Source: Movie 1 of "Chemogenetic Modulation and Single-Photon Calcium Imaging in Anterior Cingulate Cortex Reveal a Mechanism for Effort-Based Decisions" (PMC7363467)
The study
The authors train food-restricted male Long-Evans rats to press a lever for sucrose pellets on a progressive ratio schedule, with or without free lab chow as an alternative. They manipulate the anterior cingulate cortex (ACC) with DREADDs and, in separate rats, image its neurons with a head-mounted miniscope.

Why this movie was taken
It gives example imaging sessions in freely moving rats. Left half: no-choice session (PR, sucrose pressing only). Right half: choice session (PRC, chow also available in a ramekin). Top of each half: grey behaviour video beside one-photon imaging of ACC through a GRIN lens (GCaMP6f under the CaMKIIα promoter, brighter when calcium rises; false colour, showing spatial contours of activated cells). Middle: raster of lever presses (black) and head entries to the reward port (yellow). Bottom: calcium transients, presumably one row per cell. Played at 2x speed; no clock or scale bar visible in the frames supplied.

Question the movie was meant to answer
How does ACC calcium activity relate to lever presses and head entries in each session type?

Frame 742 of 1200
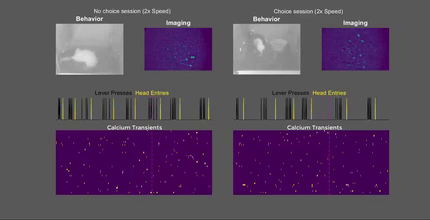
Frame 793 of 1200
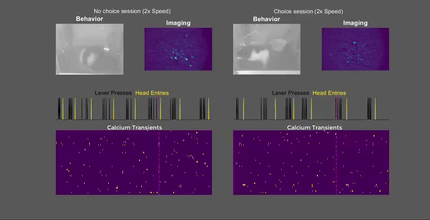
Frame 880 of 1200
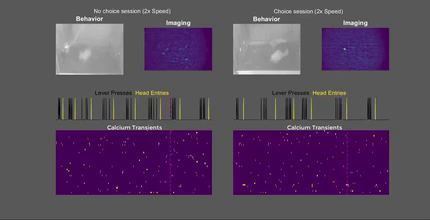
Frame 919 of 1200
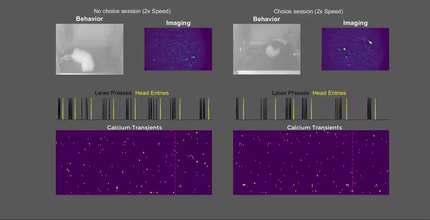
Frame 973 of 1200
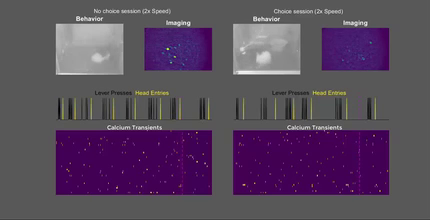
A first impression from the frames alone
An ACC cell flares when the rat rears or raises its head, in both sessions. The strongest signal at this position recurs when the rat is upright or head-up, away from both lever and reward. It is very bright at choice 753 and at no-choice 856 and 1095. The task-based account (presses, head entries, chow) does not predict this. If real, it is an exploration or head-elevation signal inside an area usually read in terms of effort and value. One caveat is that a late-bout flash near 411 lies almost at this position, so the tuning may not be exclusive. Vertical head movement can also shift the focal plane of a head-mounted microscope.

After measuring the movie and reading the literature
A cingulate cell that lit at each full rear
In one rat working for sugar pellets, one brain cell in the anterior cingulate cortex lit up strongly only four times across two sessions, including all three times the rat stood fully upright, but it did not respond to every lesser lift of the head.

What cannot be tested here comes first: there is no second movie, no measured head pitch, no static label against axial focus shift, and only one rat with four events. Head elevation in general came out against the first reader's claim.

Rats press a lever for sucrose, and the authors read anterior cingulate neurons against presses, port entries and chow visits. Now and then the animal stands up. I asked whether one neuron follows that.

The two panels show the same tissue (zero-shift r=0.69), so one cell can be followed across sessions. It has four large transients: no-choice 845-863, 1039-1043 and 1087-1101, and choice 743-767. Posture scored by image height finds three full rears, and all three carry a transient. The fourth begins as the scope swings up the right wall. Among 19 visible regions this one is the most rear-selective, and only the true alignment of 10,000 gave its score, although the height threshold was chosen after looking.

Lesser lifts do not work the same way. Of nine episodes with the scope high in the image, four carry a large transient and five do not, including a partial rise at choice 349-357. Some of the five look like turns, and depth distorts image height. The claim that survives is about full rears. The cell is also not perfectly silent elsewhere: 6 of 8 no-choice press bouts show a small bump, with a poor footprint match that could be bleed-through. Port entries show none (0 of 14). The flash at 411 belongs to a neighbour.

Did focus shift? Background texture and brightness at the events were ordinary and the cell's centroid stayed put; decay times match other cells. These are proxies on a processed display. Two of four events, 1087 and choice 743, came with more co-rising cells than usual, whereas at 845 the target rose alone. A broader state change therefore remains a serious rival.

The paper does not report this; its imaging figures are aligned to task events. The nearest opened paper finds posture and movement signals in mouse ACC (PMC13171896), and rearing is represented in other areas of rat cortex (PMC10319800). What is left as new is one rat ACC cell that responded at 3 of 3 full rears over two effort sessions. Its cause, and whether other cells share it, is untested. Full sessions with scored rears and head pitch would decide it.

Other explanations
(1) Axial focus shift, about 12%. Tested by proxy: masked background texture matches its median at the 44th-60th percentile during all four events, background mean is not raised (12th-30th percentile), and the cell's centroid does not move; no-choice in-plane shift about 0.1 px; decays 6-18 frames, within other cells' range. Not excluded: display is background-subtracted and motion-corrected.
(2) General ensemble or state change (arousal, surveying, disengaging), about 20%. Partly supported: regions rising together were 1 at 845, 3 at 1039, 4 at 1087 and 5 at choice 743, including the target; usual median 1, 95th percentile 3. So 1087 (0.045) and choice 743 (0.002) are unusual population moments, while 845 is the target alone.
(3) Chance with a sparse cell, about 5%; post hoc threshold and adjacent shifts make the shift test optimistic.
(4) Approach to the lever, about 3%: large transients fall in the 50 frames before 3 of 14 bouts; 11 bouts lack one.

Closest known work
PMC13171896 (opened, passages read): miniscope imaging of mouse ACC with head pitch/roll/yaw; postural and movement signals in many ACC neurons. Same: area, method, posture-related signal. Differs: mouse, decision task; no rearing in the passages read. PMC10319800 (opened, passages read): rearing and other actions represented in rat visual, auditory, somatosensory and motor cortex. Same: species, rearing. Differs: not ACC. PMC11112542 (abstract only): hypothalamic MCH neurons at unsupported rears in mice. Left as new: one rat ACC cell with a full-rear response in both effort sessions. Searches covered titles and abstracts of open papers only.

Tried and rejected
Head elevation in general: not supported, 4 of 9 scope-high episodes. Frame-411 firing of the same cell: rejected. Single-place signal: not favoured, rears at different places. Whole-field brightening: not seen. In-plane registration of the choice panel: unreliable, not used. Finding the cell in the movie's raster: dropped; several other cells also failed the same match, so absence cannot be claimed. Earlier statement that other off-task pauses lack the transient: withdrawn, not scored separately.

